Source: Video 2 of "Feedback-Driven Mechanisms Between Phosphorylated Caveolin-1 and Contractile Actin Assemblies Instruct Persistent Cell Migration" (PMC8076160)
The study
The authors use human osteosarcoma (U2OS) cells to ask how the actin cytoskeleton and caveolin-1 (CAV-1), the main structural protein of caveolae, affect each other and cell migration.

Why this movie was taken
It is part of the basic description of cytoplasmic CAV-1 vesicles in live cells, with no drug or knockout. Cells on fibronectin-coated glass transiently express CAV-1-mEGFP (green, CAV-1 vesicles) and mCherry-actin (red, actin filaments). Single-panel crop, spinning disk confocal, one focal plane, one frame per second; the printed clock runs from 00:00 to 00:08 (taken as seconds). The white arrow marks the starting position of a chosen vesicle and the yellow arrow its ending position. Scale bar 5 µm.

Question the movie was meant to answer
Do CAV-1 vesicles move, and if so, how does their movement relate to the actin structures nearby?

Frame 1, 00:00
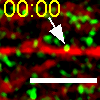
This strip of U2OS cytoplasm, about 7.5 µm across, holds two systems that may be mechanically linked: CAV-1 carriers and the actin cytoskeleton. CAV-1 is a membrane-embedded scaffold protein that oligomerises and, with cavins, shapes caveolae at the plasma membrane. In other cells, caveolae often align with stress fibres, while CAV-1 carriers that leave the surface can travel along microtubules, be held back or pushed by actin, or simply diffuse. The movie asks which behaviour a single vesicle shows over eight seconds, a time in which a thick stress fibre should persist, though thinner actin may not stay still.

At the start, mCherry-actin marks a thick bundle crossing the whole field, probably a contractile stress fibre, with thinner, fainter actin branching from or lying beside it. CAV-1-mEGFP is in many discrete puncta; the larger, irregular ones are probably clusters of vesicles that light microscopy cannot separate. Many puncta lie in actin-poor gaps, so CAV-1 is not confined to filaments. The marked vesicle sits on one edge of the bundle, where the two signals overlap. That fits tethering to actin, but a vesicle passing just above or below the fibre would look the same, and microtubules are unlabelled. One frame cannot tell whether it is anchored or moving.

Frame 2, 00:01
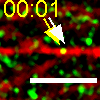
The marked CAV-1 vesicle is mobile: in one second it shifts about 0.35 µm, from the upper edge of the actin bundle onto its axis and slightly along it. The bundle keeps its position, and the large CAV-1 cluster to the right barely moves, so the vesicle has moved relative to actin rather than with a drifting cell. Stress fibres in other cells usually contract or flow at nanometres per second, so fibre movement alone is unlikely to have carried it.

The step had a component across the bundle, which weakens rigid anchoring at the starting site but still allows a loose or short-lived tether. A motor could cover this distance, but so could confined diffusion; one step cannot separate them. The vesicle's signal now overlaps actin almost completely, though it may lie just above or below the fibre. Several other puncta shift, brighten or fade, probably through local movement, some of it in and out of focus.

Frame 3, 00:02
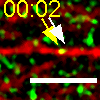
The marked CAV-1 vesicle now stays with the stress fibre and creeps along it, moving only about 0.1 µm in this second, roughly a third of its previous step. The movement continues in the same direction along the bundle, with almost none across it. This supports the idea of a loose association with actin, or confinement beside it, after the vesicle reached the fibre axis. A step this small is close to what localisation error and jitter can produce, so it does not yet show directed transport. The vesicle signal is slightly stretched along the fibre, perhaps because it moved during the exposure or because a second carrier lies close by.

The bundle itself holds its course. CAV-1 puncta in the actin-poor gaps also rearrange: the large cluster to the right, steady earlier, lengthens and merges optically with its neighbour. Mobility therefore does not require overlap with a thick bundle, and unlabelled microtubules or diffusion could contribute.

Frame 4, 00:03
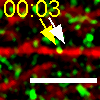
The marked CAV-1 vesicle keeps moving along the stress fibre in the same direction, by about 0.2 µm this second, while its centre edges back toward the side of the bundle it came from. Three steps one way total roughly 0.55 µm along the fibre. That hints at directed movement, but an unbiased walk would do the same about one time in four, and the uneven step sizes fit intermittent motion or a loose tether as well as a motor.

The vesicle is now stretched across the fibre rather than along it, and a faint CAV-1 bridge links it to a punctum in the adjoining actin-poor gap. This could be a membrane tubule, a fusion or fission intermediate, or simply two carriers too close to resolve; the shifting arrow also uncovers part of that punctum. The bundle stays in place, while the large CAV-1 cluster beyond the starting site shows a round body and smaller puncta, which supports its being several carriers.

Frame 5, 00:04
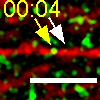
The marked CAV-1 vesicle makes its longest move along the stress fibre so far, about 0.4 µm in the same direction, bringing its total to about 1 µm in four seconds while it stays over the bundle. Four same-way steps would arise by chance about one time in eight, so directed transport gains ground without being proven. The mean rate, roughly 0.25 µm/s, is ordinary for this cell type: CAV-1 vesicles in U2OS cells averaged about 0.18 µm/s in another study (PMC7650580). Speed alone cannot say whether actin or an unlabelled microtubule is the track. The bundle itself does not slide with the vesicle.

The CAV-1 bridge to the adjoining gap is gone, and the CAV-1 there stays behind. The two were therefore separable, either carriers that had only looked joined or a thin link that broke; no fission is resolved. The vesicle's body is round again, but a fainter CAV-1 streak about 0.7 µm long now runs from it, forward and across to the fibre's opposite side, with no visible gap between them. It could be a membrane tubule drawn out ahead or another carrier lying against the vesicle. The large cluster beyond the starting site draws into one irregular body, so its members rearrange without lasting separation.

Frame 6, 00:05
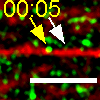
The marked CAV-1 vesicle keeps up its pace along the stress fibre, moving another 0.4 µm or so the same way, for a total near 1.4 µm in five seconds. Five same-way steps would arise by chance about one time in sixteen, and the last two were both long, so a motor-driven run looks more likely. It is still unproven, not least because this vesicle was picked out for marking, so such odds flatter the case.

The vesicle also shifts about 0.1 µm back toward the side of the bundle where it began, and only part of it now overlaps actin. It therefore follows the fibre's course without staying on its axis, which fits a loose tether, guidance along the fibre's flank or a parallel, unlabelled microtubule. It is compact and round, and the streak ahead of it is gone: a tubule that retracted and a neighbour that left focus would look alike.

Actin is changing too. A thinner strand lying beside the bundle, ahead of the vesicle, weakens at its outer side while the bundle next to it brightens, so it is probably closing onto the fibre. Elsewhere, a CAV-1 punctum across the bundle resolves into two.

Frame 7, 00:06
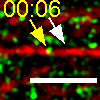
The marked CAV-1 vesicle stops: after two steps of about 0.4 µm, its centre moves only about 0.1 µm this second, mostly across the fibre and close to localisation error, so its net travel stays near 1.4 µm. The run of same-way steps therefore ends. A stop-and-go pattern fits a motor detaching, a carrier snagging on actin or another filament, or a short-lived tether, and an uneven random walk remains possible. The vesicle is stretched across the fibre, and a faint CAV-1 tail runs from it over the fibre's far edge. It may be a tubule or an unresolved neighbour, and it could be what holds the carrier here, though nothing shows a pull.

The thinner actin strand ahead of the vesicle continues to close onto the bundle: its outer side has lost most of its signal, while the adjoining bundle brightens.

Meanwhile the large CAV-1 cluster, which until now mainly rearranged in place, moves as one body about 0.5 µm in the opposite direction, roughly parallel to the fibre and slightly toward it. A fainter CAV-1 streak lies behind it, either left-behind material or separate carriers. A small punctum between it and the fibre barely moves, so neither cell drift nor bulk flow explains the shift. Carriers here are probably driven individually, and this one moves without visibly overlapping the bundle, which keeps unlabelled microtubules plausible.

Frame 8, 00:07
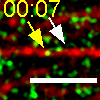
The marked CAV-1 vesicle stays paused along the stress fibre but shifts across it, moving about 0.2 µm from the flank to just past the axis while advancing only about 0.1 µm. Net travel is near 1.5 µm. It is round again and its signal overlaps actin fully, so the pause looks like local confinement around the bundle rather than rigid anchoring. A loose tether or diffusion after a motor let go would both fit.

A second CAV-1 carrier appears on the bundle's edge about 0.9 µm behind it, and a faint CAV-1 thread joins the two. The thread may be a membrane tubule, or other carriers too close to resolve; neither budding nor fusion is shown.

The bundle is not uniform here: mCherry-actin in the short stretch between the two carriers has fallen to little more than half the bundle's average, having begun near it, while the thin strand ahead has largely merged with the fibre. The fibre's course is unchanged, so this could be local thinning, stretching or a dip out of focus.

The large cluster is gone from its last position, leaving only dimmer puncta nearby, while a CAV-1 body brightens across the fibre. The cluster may have left focus, dispersed or moved too far in one second to follow; none of these new signals can be identified as it. The neighbouring small punctum holds its place.

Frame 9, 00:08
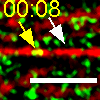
The marked CAV-1 vesicle appears to resume its travel along the stress fibre the same way, but its signal now forms two touching lobes. The nearer lobe lies about 0.55 µm ahead of its last position and the farther about 1 µm, so net travel is 2.0-2.4 µm, and this would be its largest step either way. The two-second halt was then a pause, and the move-pause-move pattern strengthens the case for motor-driven runs with interruptions, still without identifying the track.

The lobes lie fully over actin. The vesicle may have stretched, or another carrier may have joined it or entered focus. Both lobes are saturated and CAV-1 and actin signals rise across the whole field in this last frame, so brightness cannot show added material. The second carrier and its thread are gone; a fainter punctum sits between its old place and the lobes, close to where the marked vesicle paused, and cannot be assigned to either. No fusion is resolved.

The bundle keeps its course, so its sliding did not carry the vesicle, and the weak stretch behind the vesicle stays weak despite the general brightening. In an actin-poor gap, CAV-1 appears as a streak about 1 µm long, perhaps a tubule or a fast carrier. Overall, the vesicle followed the fibre, but contact with actin and a parallel microtubule remain indistinguishable.

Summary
CAV-1 carriers in this U2OS cytoplasm behave individually beside an actin bundle that holds its course. From 00:00 to 00:01 the marked vesicle moves from the edge of the bundle, probably a stress fibre, onto its axis. It then follows the bundle, slowly until 00:03 and by about 0.4 µm per second until 00:05. It pauses from 00:05 to 00:07, shifting mainly across the fibre, and by 00:08 appears to make its largest step. Net travel is about 2.2 µm, averaging 0.27 µm/s, but the last step is less certain because the signal ends as two touching lobes. The bundle slides by no more than about 0.1 µm, so fibre flow did not carry the vesicle. Probably a motor drives runs broken by detachment or tethering, on actin or an unlabelled microtubule. Faint CAV-1 extensions repeatedly join the vesicle to its surroundings. Thin actin is less stable than the bundle: between 00:04 and 00:07 a strand ahead of the vesicle closes onto the fibre and the tip of a branch fades, and the bundle weakens locally behind the vesicle. Other carriers cluster, separate and shift in actin-poor gaps, and the large cluster beyond the starting site moves the opposite way at 00:06, while some puncta stay put.

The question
CAV-1 vesicles do move, and the movie shows this clearly: the marked vesicle leaves its starting site and is displaced along the bundle at 00:02, 00:04 and 00:08. How movement relates to actin is answered only partly. The vesicle stays on or beside the fibre and travels parallel to it, with a pause at 00:06 and 00:07, so the two are spatially associated. This resembles the runs along actin bundles described in U2OS cells, where such carriers either dwell or go and then dwell, and where inhibiting or depleting formins slows CAV-1 vesicles (PMC8800513). Eight seconds is too short to place this vesicle in either class. One focal plane cannot show contact, microtubules and vimentin, which can obstruct CAV-1 vesicles in these cells (PMC7650580), are unlabelled, and actin was not perturbed, so the movie cannot show that actin carries, guides or tethers it. Mobile carriers in actin-poor gaps show that overlap with a thick bundle is not required. This is also one vesicle chosen for marking, so typical behaviour remains unknown.

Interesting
1. Carriers on the same bundle differ in mobility. A small CAV-1 punctum on the fibre's edge, behind the marked vesicle's start, stays within about 0.1 µm along the fibre from 00:00 to 00:08. It might be a surface caveola, while the marked vesicle is internal. The contrast is fairly certain, its cause a guess. Combined TIRF and confocal imaging with labelled cavin-1 could test it.

2. A CAV-1 punctum at the edge of the thin strand stays within about 0.15 µm until 00:05, while the mCherry-actin on both sides of it falls by about half or more. The strand's signal moves onto the bundle rather than simply fading, at least until 00:05, so this looks like lateral merging. The punctum's position may not depend on the strand, although a focus change could contribute and the arrow partly covers it later. Confidence is low; fast z-stacks and mild latrunculin treatment would help.

3. The marked vesicle carries faint CAV-1 extensions at 00:03, 00:04, 00:06 and 00:07 and is two-lobed at 00:08, when a streak about 1 µm long also appears in a gap. These could be tubules, carrier encounters or motion blur, and the last frame is brighter throughout. Confidence is low; faster super-resolution imaging with labelled microtubules, and photoactivatable CAV-1 to test membrane mixing, could separate them.

